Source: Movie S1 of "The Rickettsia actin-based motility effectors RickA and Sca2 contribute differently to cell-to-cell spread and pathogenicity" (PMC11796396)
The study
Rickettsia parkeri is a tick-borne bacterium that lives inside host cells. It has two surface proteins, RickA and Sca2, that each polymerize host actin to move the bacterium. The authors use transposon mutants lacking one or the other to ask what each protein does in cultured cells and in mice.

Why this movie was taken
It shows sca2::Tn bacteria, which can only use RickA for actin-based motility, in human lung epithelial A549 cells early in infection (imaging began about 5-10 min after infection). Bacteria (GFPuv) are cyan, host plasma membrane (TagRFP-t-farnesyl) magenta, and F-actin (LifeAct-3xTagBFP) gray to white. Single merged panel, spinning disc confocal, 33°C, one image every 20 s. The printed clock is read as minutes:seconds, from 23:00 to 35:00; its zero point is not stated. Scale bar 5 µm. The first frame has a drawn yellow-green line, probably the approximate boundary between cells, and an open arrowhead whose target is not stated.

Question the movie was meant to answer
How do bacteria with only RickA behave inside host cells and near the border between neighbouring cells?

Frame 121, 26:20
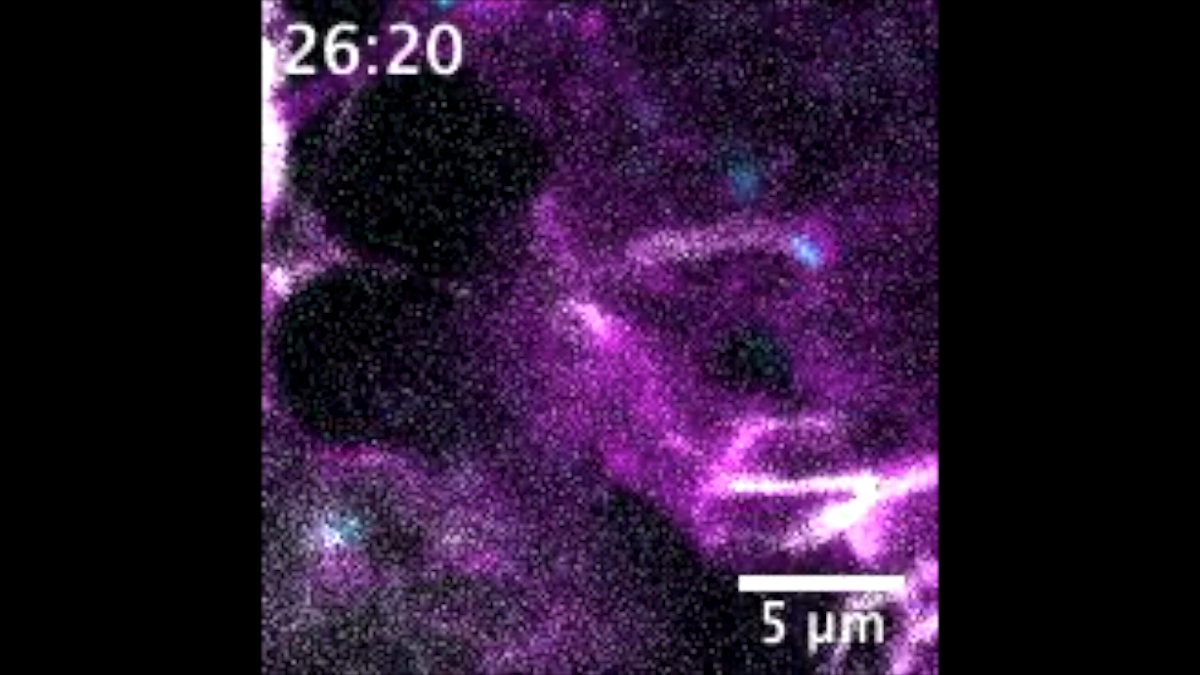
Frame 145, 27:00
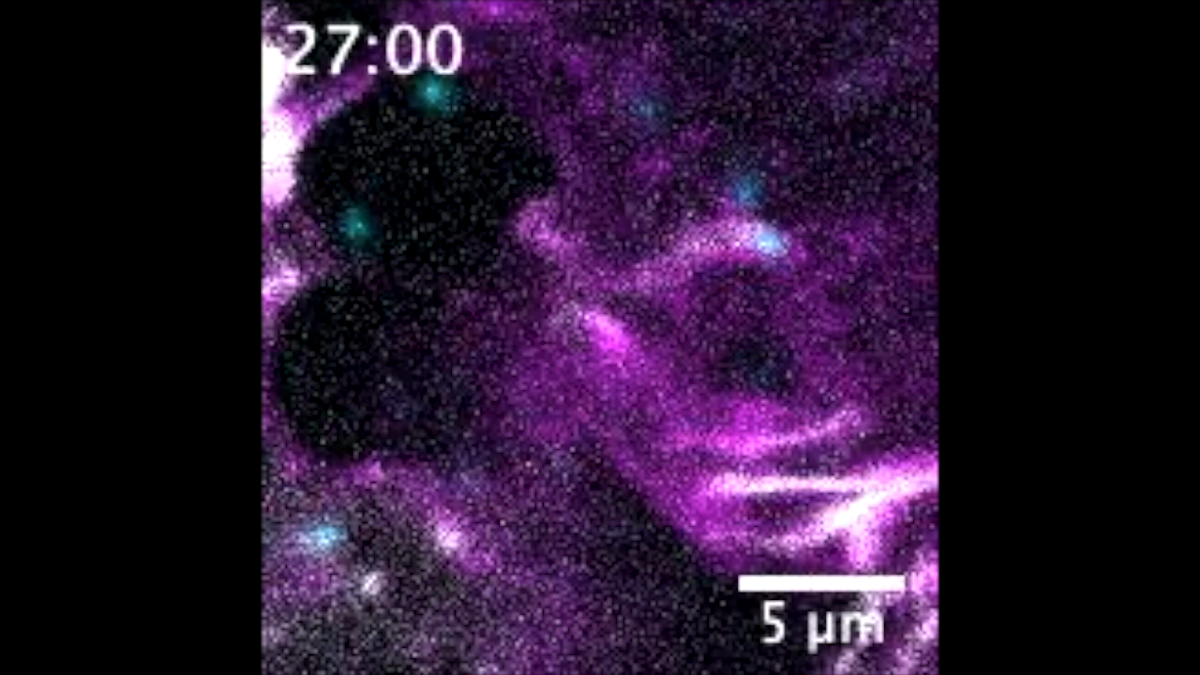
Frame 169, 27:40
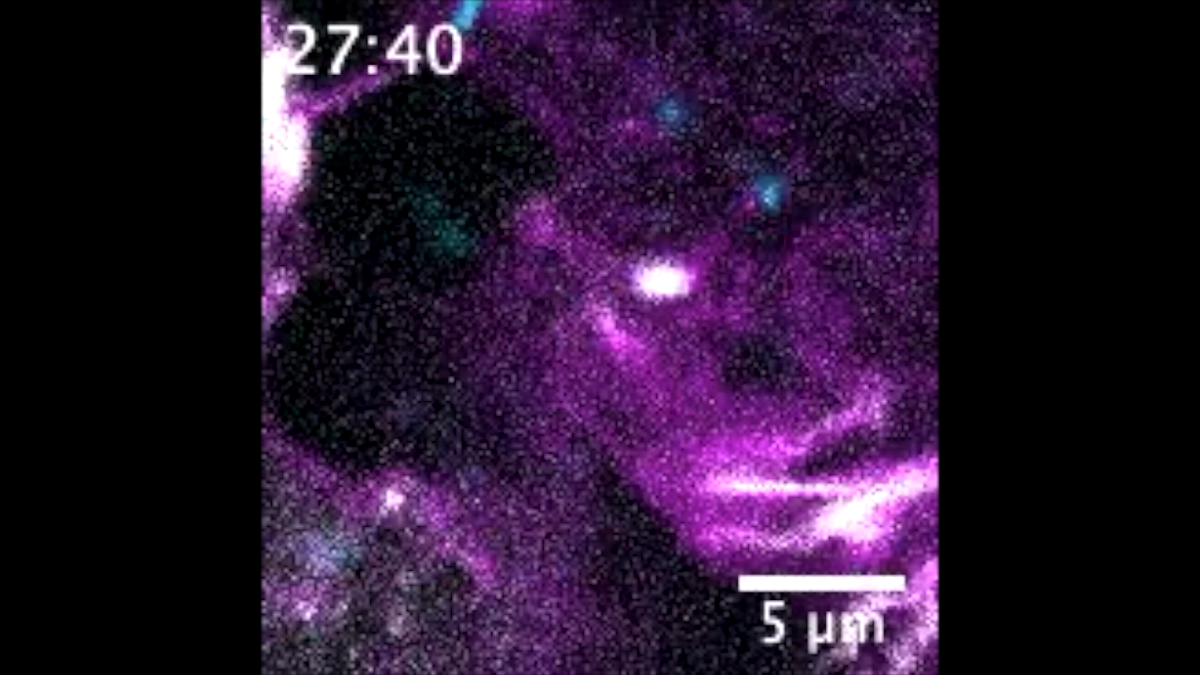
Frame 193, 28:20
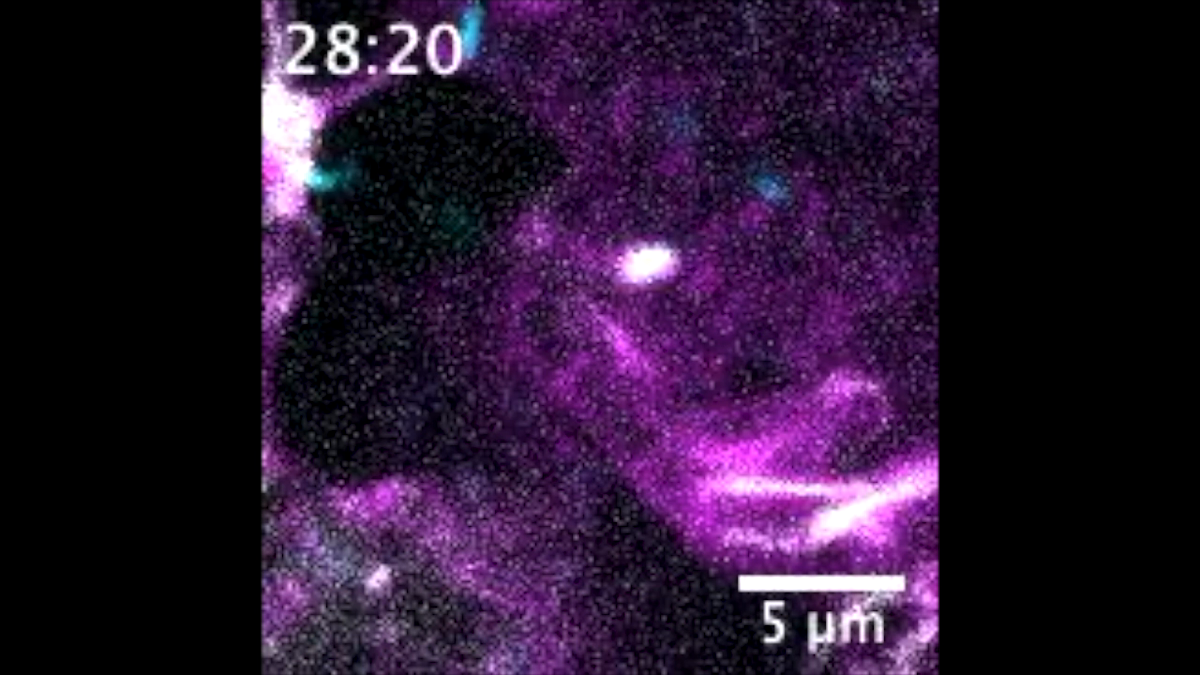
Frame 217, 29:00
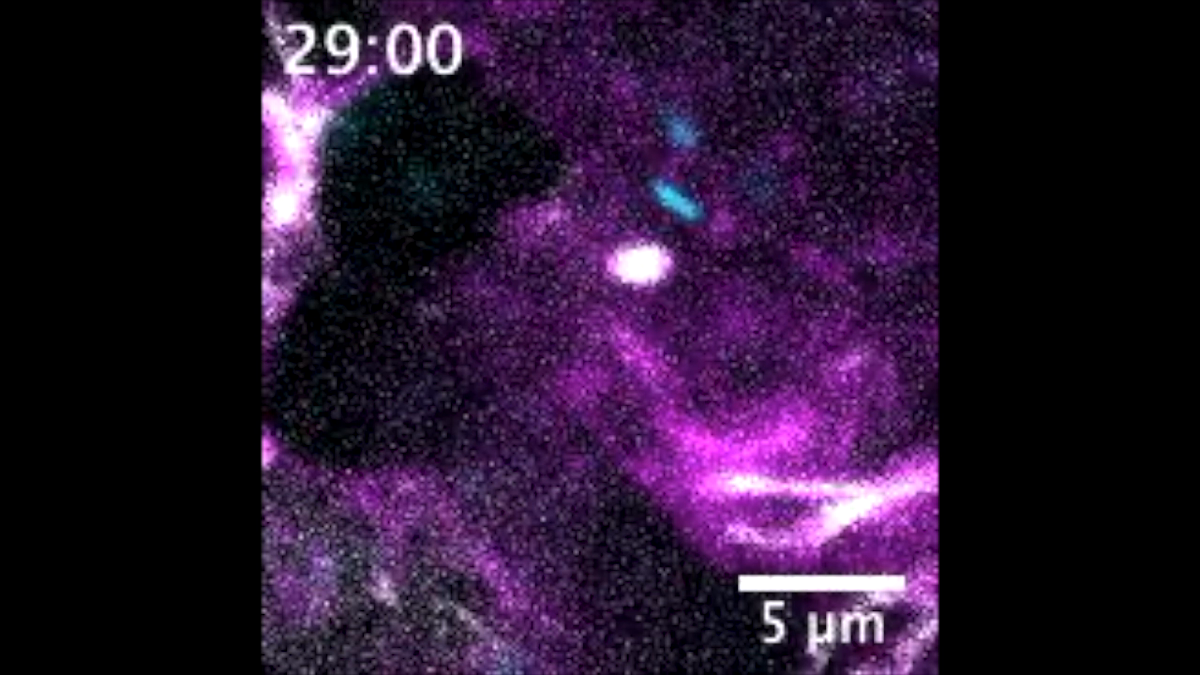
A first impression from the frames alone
Tail collapse ends in a sudden actin-membrane compaction that hides the bacterium within 20 s. Seen: at 27:20 a rod is still distinct beside a short, moderately bright tail. By 27:40 there is one saturated body under 2 µm long, and it stays intense for minutes. Because the display saturates, the roughly one-quarter rise in F-actin signal in my notes is a lower limit. Established: in Shigella, protrusions can collapse to compact bodies before either vacuole formation or retraction. Inference: besides crumpling of old filaments, a fast new burst of actin at the bacterium, or actin recruited by the recipient during engulfment, could explain the jump. The abruptness makes active assembly worth testing.

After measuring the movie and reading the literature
Actin packs around a bacterium as protrusion collapses
In one filmed event, the actin-filled finger carrying a Rickettsia into a neighbouring cell shortened to a compact actin coat that stayed bright for nearly five minutes; the bacterium only looks hidden because the merged image clips, membrane compaction is not supported, and new actin growth is untested.

What could not be tested comes first. The film is a merged, clipped single view with the same actin label in both cells, so it cannot show whether the actin is old or new, donor or recipient, or still turning over. What follows rests on one event.

In that event, a Rickettsia able to move only by RickA pushes a long curved finger into the neighbouring cell, then shortens back. Each exposure is repeated for 12 frames, so the final step lies between two consecutive exposures, 20 s apart. A short tail with a rod at one end becomes an oval about 1.2 by 0.8 um at half height, with clipped pixels until 32:20. Distant structures neither brighten nor sharpen at that step, though local tilt remains possible.

Two parts of the first description come from the display. The paper prints 27:40 in separate channels: the bacterium is a clear rod, actin is an oval wider than the rod, and membrane is a faint ring-like outline. The bacterium is not hidden, and membrane compaction is not supported.

The actin rise is present but does not establish a burst. A clip-aware fit, checked on planted bodies, rises 20% in one interval and 49% in two. Yet whole-tail totals over the five preceding exposures ranged from 307 to 548 k. Against simple packing, the plateau averages about 535 k, some 23% above the mean of those totals, and peaks at 605 k. Packing of existing tail actin is my preferred reading, at 55%; a burst is kept at 20%.

The long life of the coat is the more unusual part, but it too is weak. Fitted actin falls 22% and peak brightness 39% in 220 s. A nearby donor actin spot had seemed to fade faster, but over the same period it fell only from 101 to 85, so that comparison fails.

In the other three movies the pattern repeats partly in one. In S2 a RickA bacterium that fails to spread also gains a bright body, over about 100 s, so such a body need not mean engulfment. It is not seen in the S4 frames viewed. S3, with Sca2, has none at engulfment, but later pink-white bodies there were not resolved.

The source paper pictures the event and counts the class as 12 of 26 successful, without measuring the coat in what I read. Shigella vacuole-like protrusions are the nearest precedent; Shigella cortical actin and the Listeria recipient shell are close. What is left is one R. parkeri example of a coat lasting minutes: a modest new case of a known kind.

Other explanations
1. New actin burst at the bacterium (first reader), about 20%. For: fitted integral +20% then +49% in 40 s; peak 605 k above all five earlier totals. Against: earlier totals swing 307 to 548 k; clipped single merged view; 27:20 is a local low.
2. Recipient-cell actin coat, about 10%. For: known around Listeria invaginations; actin oval wider than the rod in Fig 2. Against: S2, a failed event, also gains a bright body. Both cells are labelled, so untestable here.
3. Donor cortical actin forming in the protrusion, about 5%. In Shigella it goes with failure; the authors count this event as success.
4. Local tilt or focus as the whole cause of the brightness gain, about 10%. Not excluded by distant structures; does not explain the changed shape and position.
5. Display clipping: near certain as the cause of the vanished rod and white colour; does not explain the actin oval, seen in the separate panel.

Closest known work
Nearest: PMC4786538 (opened) and PMC12165337 (opened): Shigella protrusions collapse, through loss of the actin network in the neck, to a compact vacuole-like compartment that resolves or retracts. Same: collapse to a compact body. Different: organism; no lasting bright actin coat in the passages read.
PMC8853559 (opened): new cortical actin in Shigella protrusions, linked to failed resolution. Same: late actin around the bacterium. Different: outcome.
PMC8593688 (opened): mDia1 actin shell around Listeria invaginations in the recipient cell. Same: actin coat at a spread site. Different: thin shell on an elongated protrusion, source known.
PMC12421892 (opened): Listeria donor membrane collapses to a globule; a membrane event.
PMC3728924 (opened): review; nothing on this in the passages read.
Left as new: one R. parkeri RickA example in which a compact actin coat lasts minutes after collapse.

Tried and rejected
Unmixing channels inside the body: all three clip. Flank R/G ratio, 1.57 at 27:40 versus 1.38-1.68 in the tail: no sign of added membrane, but clipped pixels are excluded, so weak. Late fits after 32:40 unstable (123-481 k), not used. S2 tracker followed another bacterium before f361; only f361-421 used (green 172 to 520 k, including GFP), checked by eye. Donor spot as a decay standard: withdrawn, because in the overlapping window it hardly decays (101 to 85). Searches found no open paper closer than those named; the earlier wild-type R. parkeri spread paper (the source's ref 16) was not found and not read.

